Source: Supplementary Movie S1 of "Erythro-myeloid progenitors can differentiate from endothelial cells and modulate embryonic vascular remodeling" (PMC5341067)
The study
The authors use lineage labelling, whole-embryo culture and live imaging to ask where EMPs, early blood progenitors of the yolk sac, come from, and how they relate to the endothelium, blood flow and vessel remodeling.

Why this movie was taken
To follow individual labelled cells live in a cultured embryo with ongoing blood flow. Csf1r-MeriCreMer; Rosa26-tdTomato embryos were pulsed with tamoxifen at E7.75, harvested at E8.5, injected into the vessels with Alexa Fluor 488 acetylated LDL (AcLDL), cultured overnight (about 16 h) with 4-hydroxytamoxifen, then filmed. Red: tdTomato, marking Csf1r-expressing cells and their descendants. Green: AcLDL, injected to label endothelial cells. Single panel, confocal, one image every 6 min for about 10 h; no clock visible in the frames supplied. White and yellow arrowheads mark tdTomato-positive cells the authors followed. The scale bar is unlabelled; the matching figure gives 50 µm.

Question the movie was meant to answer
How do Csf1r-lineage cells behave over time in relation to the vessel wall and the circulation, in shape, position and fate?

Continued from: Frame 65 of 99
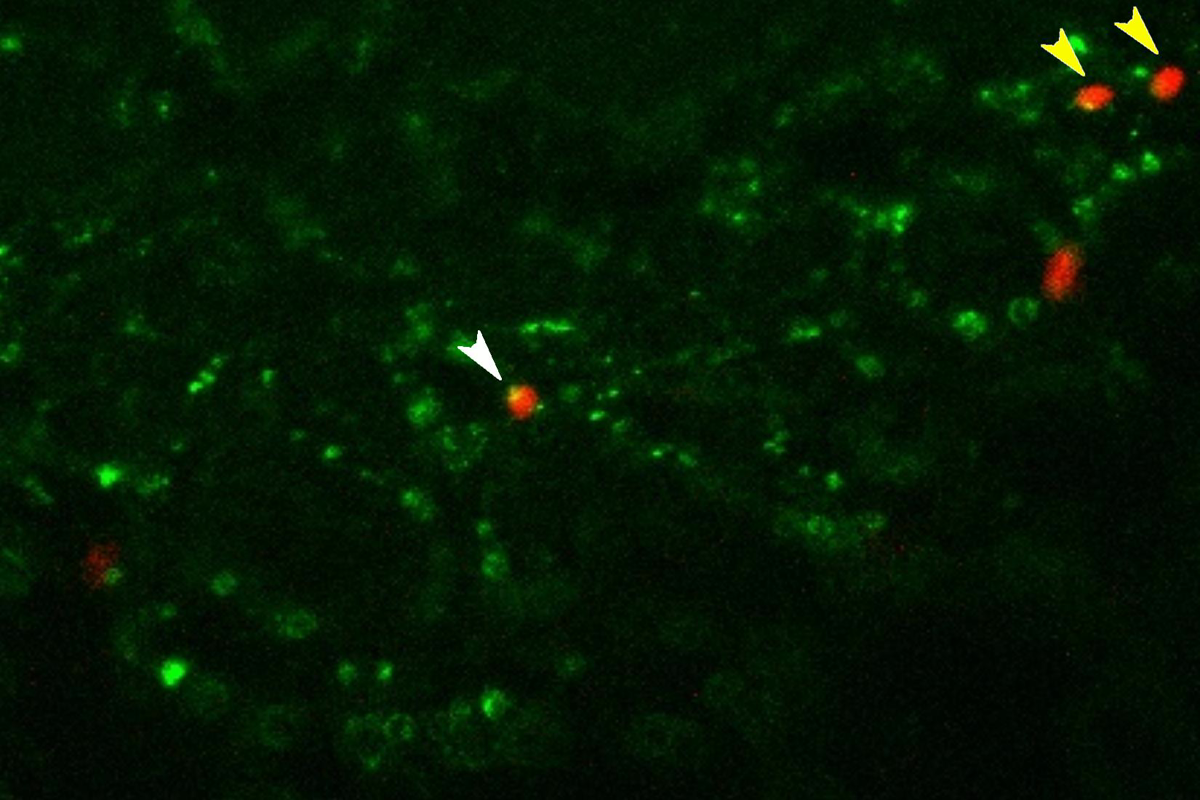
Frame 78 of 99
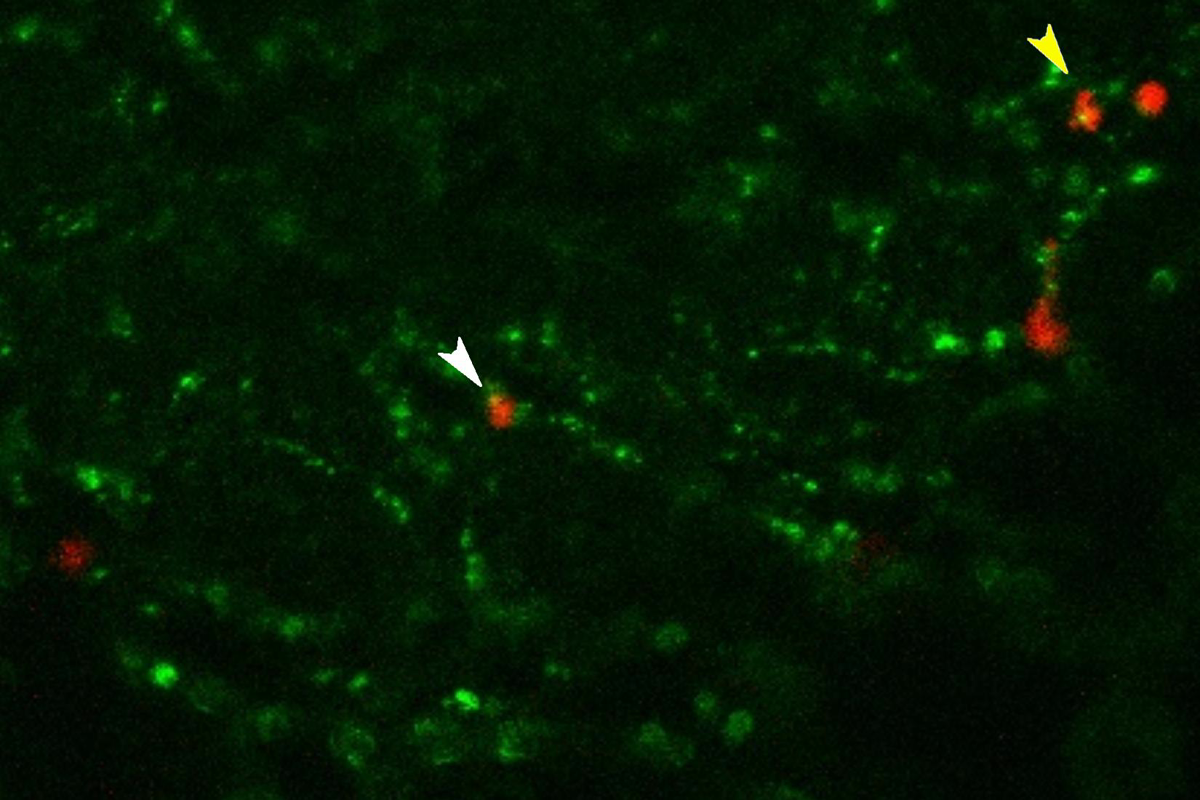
The unarrowed compact cell begins to leave its site at the vessel margin but stays tethered there. It is an oval for about 54 minutes; then within 24 minutes its body moves away from the AcLDL-positive strand, leaving a thin tdTomato process along that strand. The body displaces fastest in the last 12 minutes, while the process tip stays near the cell's old edge or slightly beyond it. That suggests a trailing tail still adhering to endothelium, with the body crawling or dragged by flow; active protrusion could contribute. Nearby cells do not stretch this way, so I was too quick to reject a flexible cortex in this cell.

The white-arrowed cell stays attached but is no longer spherical: over the last half of the interval it becomes an oval whose long axis lies across the wall, with AcLDL at the end away from the AcLDL-positive strand. It may be bulging from the wall or preparing to divide. A round tdTomato cell with some AcLDL appears near it in one frame only. Its sharp outline means it was still during the scan, so it was probably a circulating cell that paused on the wall, as yolk sac pre-macrophages do in other work (PMC5758709).

The yellow-arrowed cells stay apart. The near one becomes irregular only in the latest frame, possibly beginning to protrude.

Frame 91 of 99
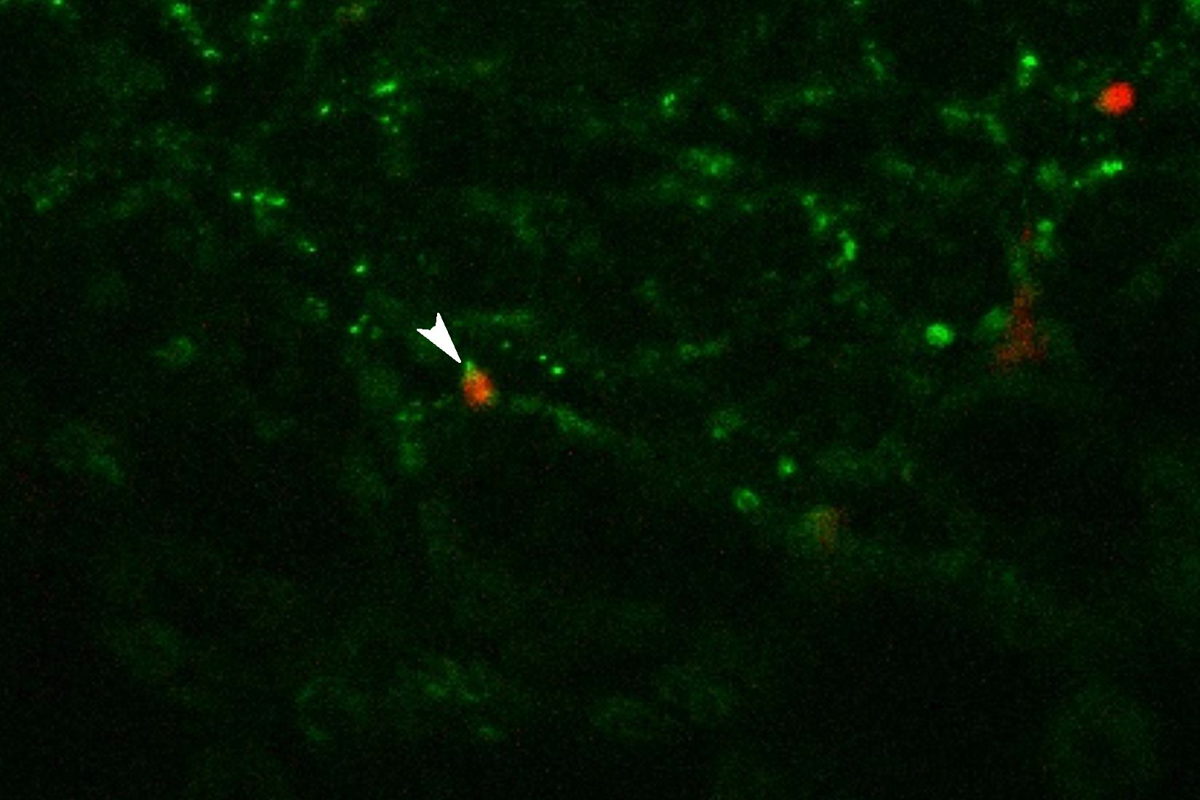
The AcLDL-bearing yellow-arrowed cell leaves its site, probably released into the circulation. It vanishes within 12 minutes of becoming irregular, while its partner stays bright and sharp at its expected place; because the image between merely repeats the irregular one, no intermediate stage is seen. The cell does not return over the next 66 minutes. A general focus change therefore cannot explain the loss, although rapid movement to another depth could, and no passage into a lumen is visible. Its irregular outline, which I read as possible protrusion, may instead have been the breaking of its last adhesions, with shear from flow completing detachment.

The unarrowed compact cell fades and sharpens but keeps its process along the AcLDL-positive strand for 78 minutes. Its body meanwhile spreads sideways and ends dim and broad-based, as a cell flattening onto a surface would. Its adhesion is thus durable, and I was too quick to say it was beginning to leave.

The white-arrowed cell stays oval across the wall for most of an hour, up to about 25 µm long, then becomes compact again, still AcLDL-capped and beside the same endothelium. Rounding alone has not released it. The edge-most labelled cell fades with surrounding AcLDL, so its loss indicates a depth change.

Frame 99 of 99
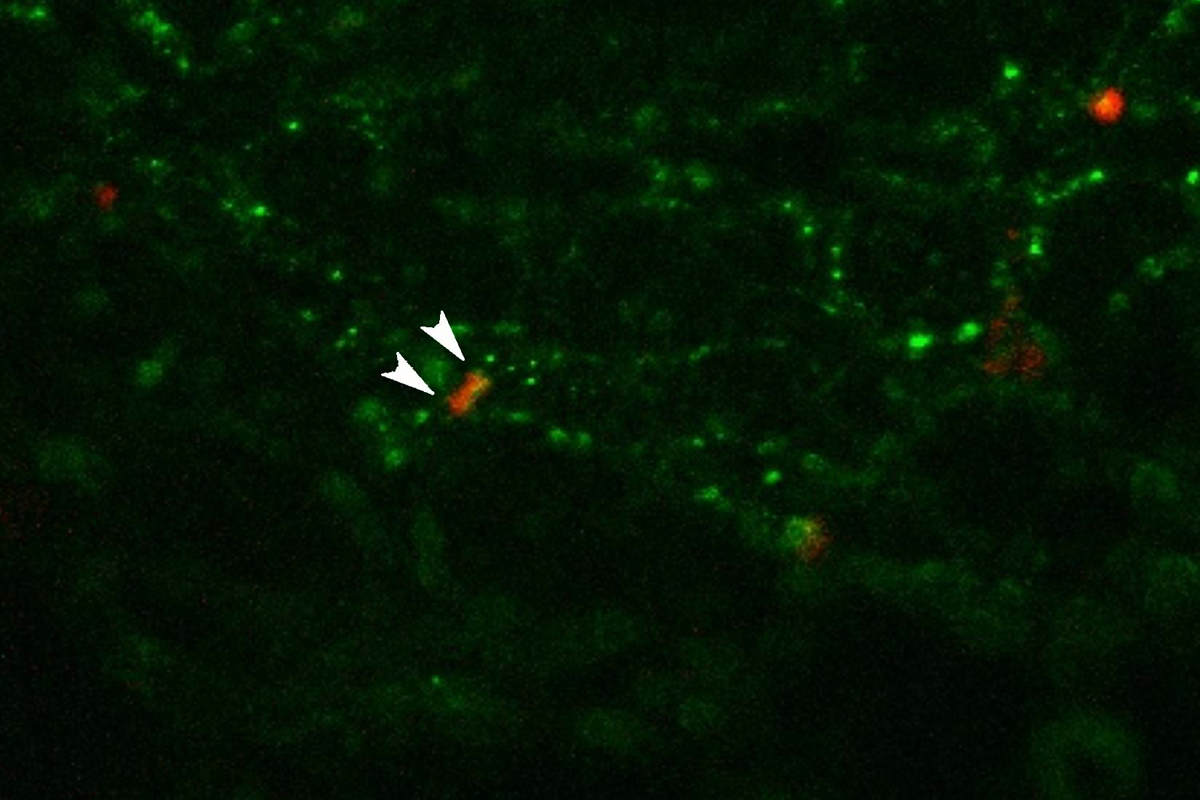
The rounded white-arrowed cell is probably starting to divide at the vessel wall. It stays a compact oval for about 42 minutes, then becomes a bar within the last 6, lying across rather than along the AcLDL-positive strand. The authors now mark its two ends separately. Anaphase elongation would do this, with AcLDL-loaded endosomes and lysosomes shared between daughters, since AcLDL runs along much of the bar. However, no cleft is visible and the movie ends here, so shape change or a neighbour coming into focus remains possible. I read its long rounding mainly as hemogenic transition; preparation for mitosis may have contributed at the end.

A small tdTomato cell appears farther along the plexus and holds its place for at least 24 minutes, so it is probably adherent or newly in section rather than flowing past. The cell with the process turns patchy beside sharp AcLDL puncta, suggesting it is thinning or leaving the section. The remaining yellow-arrowed cell stays round and in place.

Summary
In the yolk sac, AcLDL-bearing endothelium encloses flowing blood, and in other work hemogenic endothelial cells there round up and release EMPs (PMC8205888). Here, sparse Csf1r-lineage cells behave in three ways over almost 10 h: some hold their sites and change shape, some crawl, and some pass in the blood. The white-arrowed cell lies thin along an AcLDL-positive wall, about 40 µm long at 1 h. It shortens and thickens gradually, to under 30 µm by 2 h, and is round by about 4.2–4.4 h. It stays beside the same endothelium for more than 5 h with an AcLDL cap, oval across the wall from about 7.2 to 8.6 h. At 9.8 h it becomes a bar lying across the wall, probably starting division.

The yellow-arrowed cell looks two-lobed by 1.0 h, switches between one compact body and shallow lobes, constricts deeply by 3.8 h and parts into two cells, mostly by 4.4 h. The AcLDL-bearing one vanishes by 7.9 h, probably released, while its partner stays. Two other labelled cells crawl at about 1 µm/min: one passes the yellow-arrowed pair (0.9–1.8 h), and one at the far end of the field covers about 70 µm before disappearing at 3 h. The unarrowed compact cell leaves a process along endothelium from about 7.3 h. Single-frame streaks (2.0–2.6 h) and single-frame round cells (5.7 and 6.6 h) suggest other cells arriving and passing in flow.

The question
The movie answers partly. Its clearest results are a change of shape in place and slow migration. A flat, wall-aligned Csf1r-lineage cell (frames 1–21) thickens (by 39), rounds (by 43–45) and stays beside the wall. This fits an endothelial-to-hematopoietic transition, but AcLDL also enters macrophages, so endothelial origin is not proven. Two cells move one-way against fixed neighbours (frames 10–19 and 13–28), so labelled cells are not only anchored or flowing. Proliferation is probable: the authors mark the yellow-arrowed cells as two from frame 10, they are clearly two by 43–44, and the white-arrowed cell forms a bar at 99. Neither sequence shows nuclei dividing, and the time of the first division is uncertain. Entry into circulation is weakest: one cell disappears between frames 78 and 80 while its partner stays sharp, but no passage into a lumen is seen. Final blood fate is not shown.

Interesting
Rounding and release appear to be separate steps. The white-arrowed cell stays compact beside endothelium for hours, so a retained adhesion may hold it until division or shear frees it. I am fairly confident of the delay but not of its cause. Blocking integrins or VE-cadherin, or altering flow, while imaging lumen and membrane in 3D would test this.

The two yellow-arrowed cells differ: the AcLDL-rich one disappears and its partner remains. If they are sisters, endosomes and lysosomes, and perhaps fate, may be shared unequally. Confidence is low, because sisterhood is unproven and this is one pair. A nuclear reporter with multicolour clonal labelling and a lysosome dye would test it.

Crawling cells and the cell with a lasting process may be patrolling the vessel wall, as progenitors or early macrophages. The movement and the process are clear; whether they are inside the lumen, and their function, are guesses. Live actin imaging with a lumen dye, then staining for Kit, CD41 and F4/80, would help distinguish these.

